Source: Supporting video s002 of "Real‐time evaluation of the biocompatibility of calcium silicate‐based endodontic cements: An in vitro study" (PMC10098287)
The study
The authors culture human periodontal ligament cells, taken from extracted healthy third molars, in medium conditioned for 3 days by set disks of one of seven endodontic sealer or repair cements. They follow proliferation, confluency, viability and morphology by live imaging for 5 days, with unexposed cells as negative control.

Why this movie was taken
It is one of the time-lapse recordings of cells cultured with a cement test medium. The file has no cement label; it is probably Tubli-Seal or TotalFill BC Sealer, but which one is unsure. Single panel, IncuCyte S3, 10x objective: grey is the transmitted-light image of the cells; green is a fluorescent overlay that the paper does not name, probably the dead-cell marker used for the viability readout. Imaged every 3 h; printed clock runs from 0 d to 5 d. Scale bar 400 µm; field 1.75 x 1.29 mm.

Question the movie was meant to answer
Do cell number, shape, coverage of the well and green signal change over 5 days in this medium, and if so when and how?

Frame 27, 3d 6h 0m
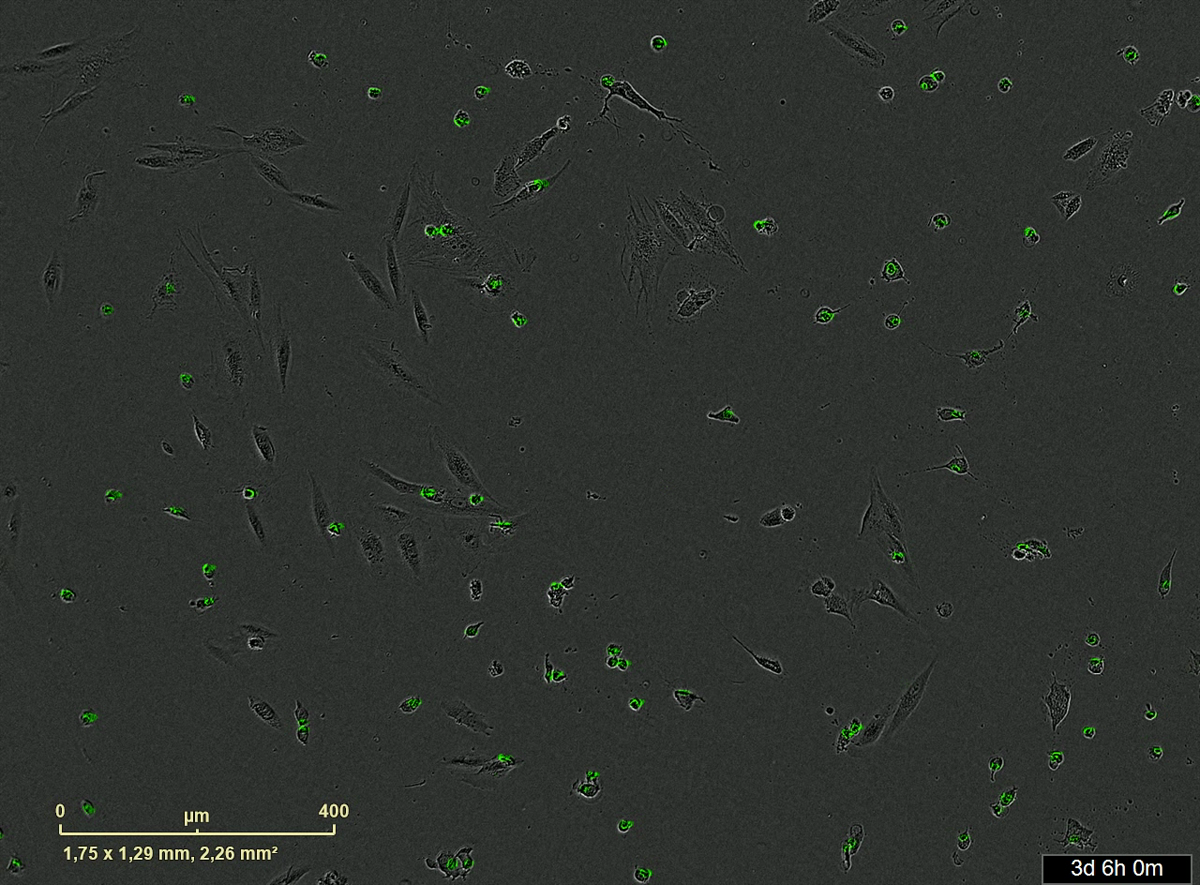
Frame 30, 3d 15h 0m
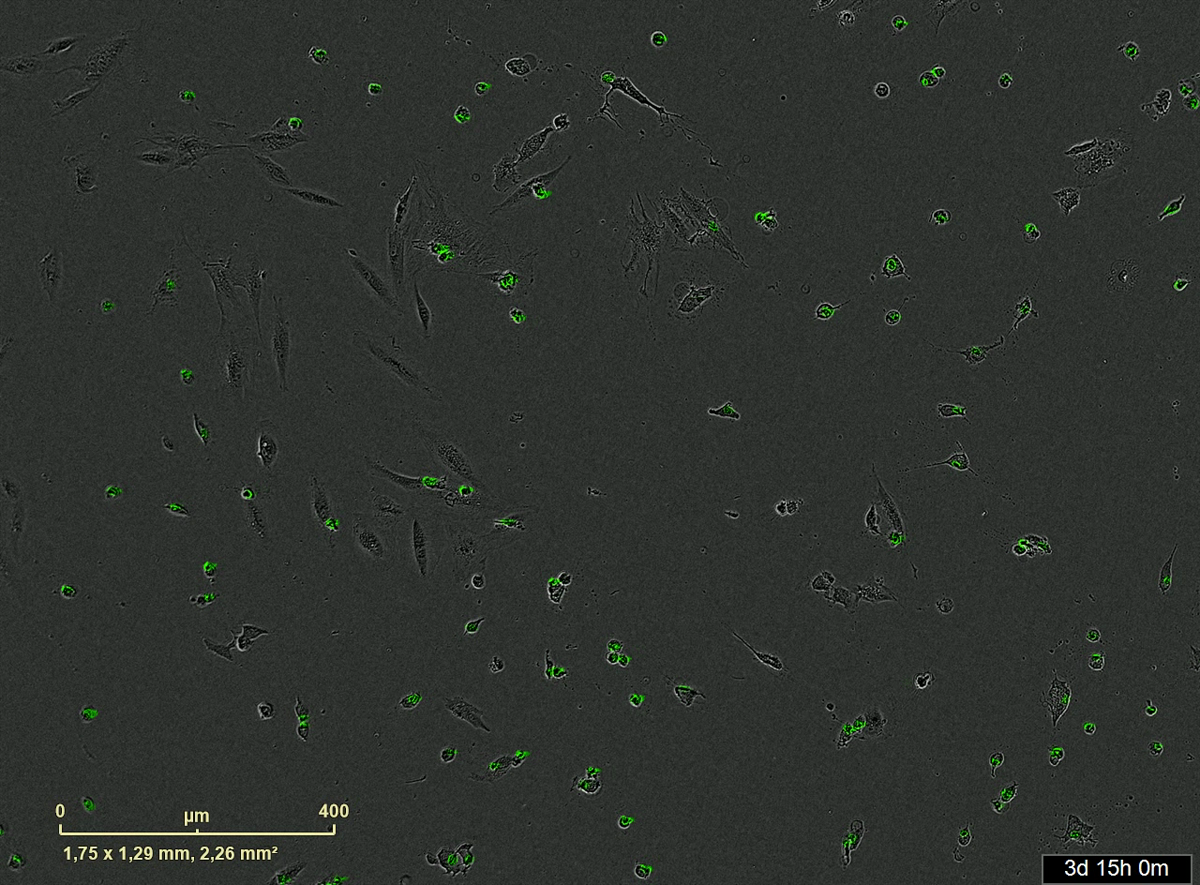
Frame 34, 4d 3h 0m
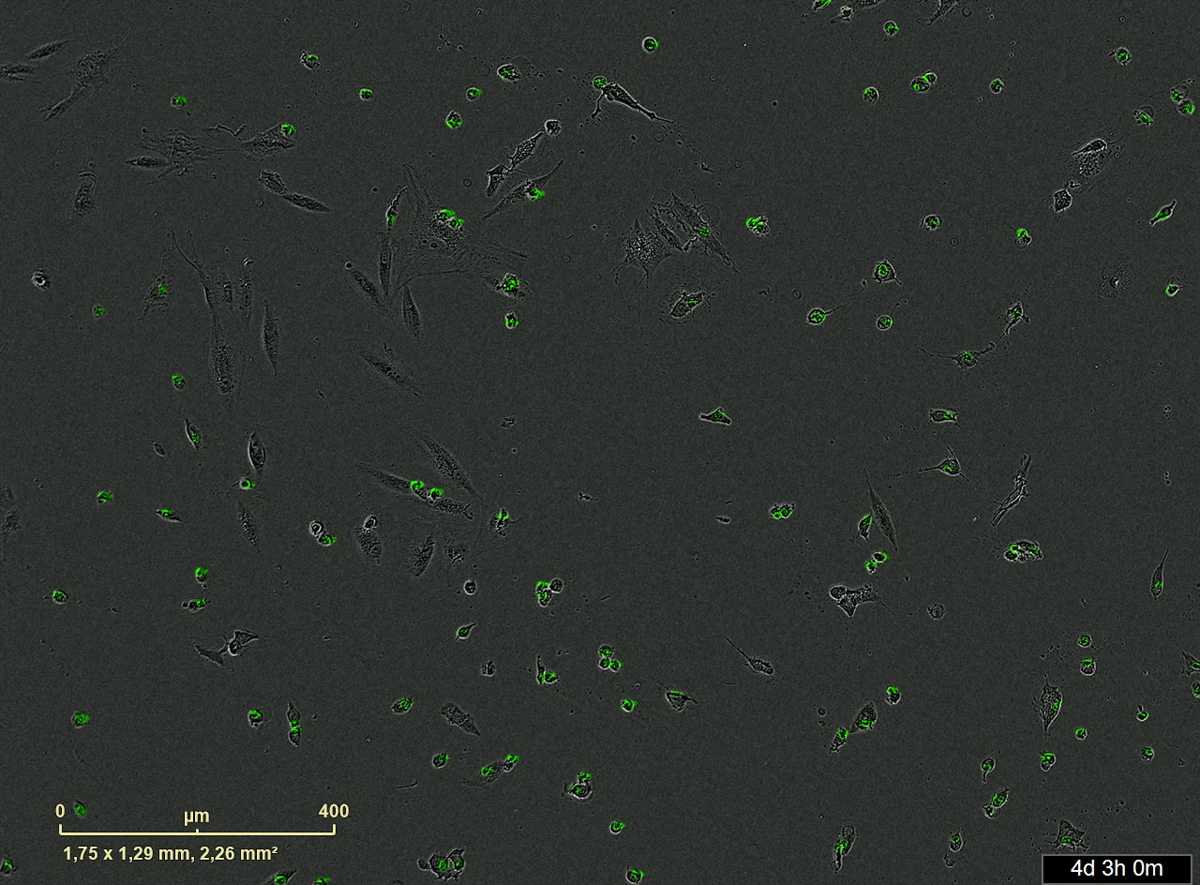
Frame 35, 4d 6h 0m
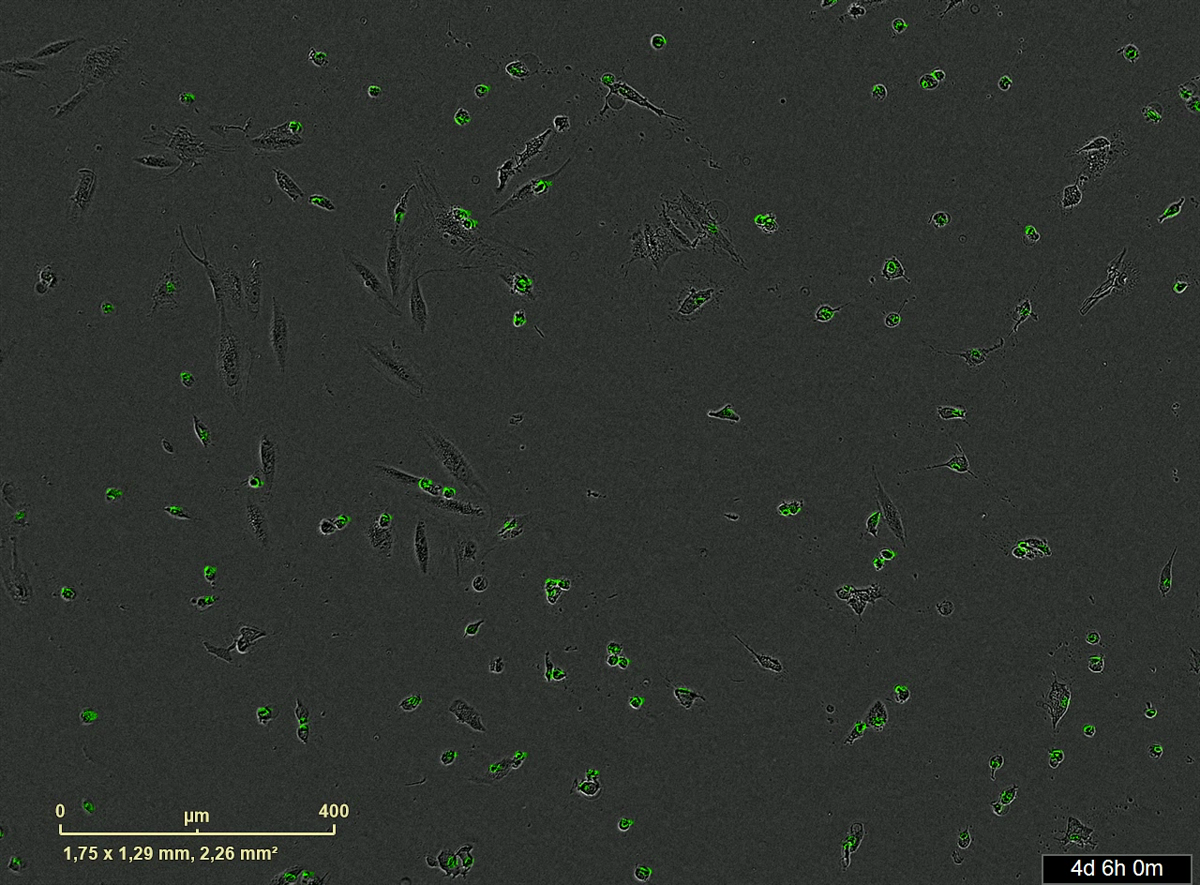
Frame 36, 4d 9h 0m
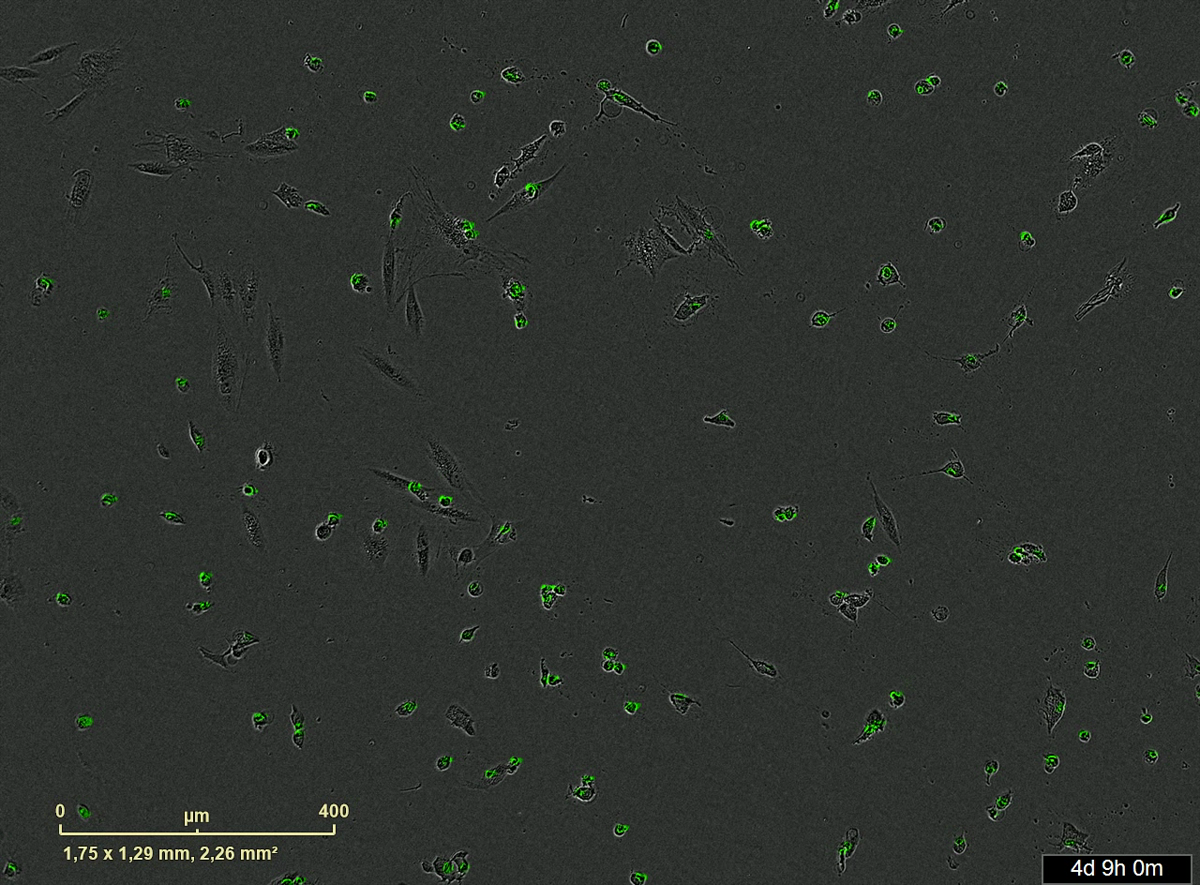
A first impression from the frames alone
Large clear blisters appear on two cells hours before they become labelled. Seen: a thin-walled, clear round outline stands at the edge of the spread upper-centre group at 78 h, and the cell there shows signal from 81 h while keeping its spread outline. The granular oval cell just below carries a smaller clear round outline from about 75 h and is clearly labelled only around 90 h. The notes do not describe either blister. Established: smooth, organelle-free blisters that swell before permeability dyes enter are typical of oncotic or lytic death, whereas apoptosis usually gives many small blebs. Inference: at least some late deaths may be swelling deaths (ion or ATP failure, or a pore-forming pathway) rather than adhesion loss followed by secondary necrosis. With two cells and 3 h sampling, a passing bubble or out-of-focus debris is not excluded.

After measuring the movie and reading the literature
Two dying cells blistered before dye entry
In medium from a toxic dental sealer, two of 83 inspected dye-entry events showed one large clear blister before any dye could be detected, by about 12 hours in one cell and by a single 3-hour frame in the other; this looks like the familiar death by swelling, but no test of the death pathway was made.

The tests that would name the death pathway (caspase, annexin V, inhibitors, osmotic support, faster imaging) cannot be run on these files, so the swelling-death reading stays an inference. What can be checked is whether the blisters exist and whether they precede the dye.

They exist. In the contracted oval cell nothing protrudes at 72 h; a small dark bud stands on its flank at 75 h, widens to about 31 um by 90 h while paling, and has collapsed by 96 h. Green is at bare-plastic level until 84 h, first rises at 87 h and is strong by 96 h. In the still-spread upper cell a larger outline appears between 75 and 78 h and label between 78 and 81 h; the blister stays to the end. Averaged images score well above 60 bare-plastic fits, although the oval cell's edge already did so before the blister, and single frames do not separate cleanly from debris. Persistence and attachment exclude a passing bubble.

They are not the rule. Of 83 label onsets inspected unblinded, about 10-11 had a large smooth blister or balloon, 4-6 before clear label, and only these two cells over a true dye baseline; one had a lag longer than a frame. In event 77 weak green came before the blister. Most cells rounded or shrank without one. In the other toxic movie about 3 of 71 inspected events swelled a frame before label. The two healthy movies showed none in the frames viewed, but had only 13 and 0 onsets.

Attached cells with a large persistent bleb before rupture match lytic death as described with propidium and caspase controls, and oncosis in ATP-depleted cells. The dye is Sytox and the field matches the paper's Tubli-Seal panels; that cement was already reported to kill these fibroblasts mainly by necrosis. That is support by analogy. The upper cell, never rounded, favours primary lysis; the oval cell, long contracted, could equally be in secondary necrosis. Fluid entry, ion influx or ATP loss were not measured.

The source text does not mention blisters or mode of death. Figures 4, 5 and 6 were opened; Figures 1-3 were not, for lack of calls.

Verdict: a correct detail in two cells, probably a familiar kind of swelling death, with one long interval as the only new element.

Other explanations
1) Terminal blister of secondary necrosis after contraction or apoptosis (about 0.4-0.5 for the oval cell, 0.3 for the upper). For: long contraction and retraction residues of the oval cell; most deaths in the film round or shrink first. Against: the upper cell stays spread; no dancing small blebs, though 3 h sampling could miss them. Untested. 
2) Faint early dye entry hidden by overlay threshold or compression (about 0.2 for the lag). For: event 77 has weak green 9 h before its blister and 15 h before clear label. Against: chroma equals bare plastic until 84 h (oval) and 78 h (upper). Raw fluorescence is not available. 
3) Passing bubble or debris (<0.03). For: small rings on bare plastic. Against: fixed to the cell for 7 and 15 frames, growth, paling. 
4) Nuclear gas bubble (PMC4480731; <0.03). For: one bubble per cell before propidium entry. Against: needs UV/cold shock and low temperature, and is much faster. 
5) Focus or registration artefact (<0.02): the outline stays in place after local registration while neighbours stay sharp.

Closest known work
NEAREST, PMC6994697 (opened, passages): time-lapse phase imaging; lytic death shows persistent large or multiple small membrane blebs with swelling before rupture in cells that stay adherent, with PI and caspase 3/7. Same morphology; differs in prostate lines and drugs, and in having the pathway tests this movie lacks. 
PMC5995990 (opened, passages): Tubli-Seal on human periodontal ligament fibroblasts, annexin V/PI at 24 h, mainly necrosis. Same cement and cell type; no time-lapse, no blisters. 
PMC3513597 (opened, passages): review; ATP depletion, oncotic blebbing, rupture. 
PMC4480731 (opened, passages): nuclear gas bubble before PI entry; different trigger and temperature. 
PMC12561346, PMC10669418 (title/opening only). 
LEFT AS NEW: only the cement/cell setting seen over time, and one cell with a roughly 12 h blister-to-dye interval.

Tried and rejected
Passing bubble, focus and registration artefact: rejected by persistence and local registration. 'Blister precedes label' as a rule: rejected, 4-6 of 83 before clear label and 2 of 83 over a true baseline. First circle fit: upper centre misplaced and edge-locked, discarded. Single-frame ring test: did not separate the blisters from a debris-containing null; mean-image test did, with the oval pre-blister score also above null. First 'event 77' close-up was at the wrong coordinates; corrected in a check. Not scored: events 0-17 here and the 48 s001 onsets at 3 h; registration jumps of about 70 px near frames 5-6 make early detection unreliable. Scoring was by one unblinded reader.

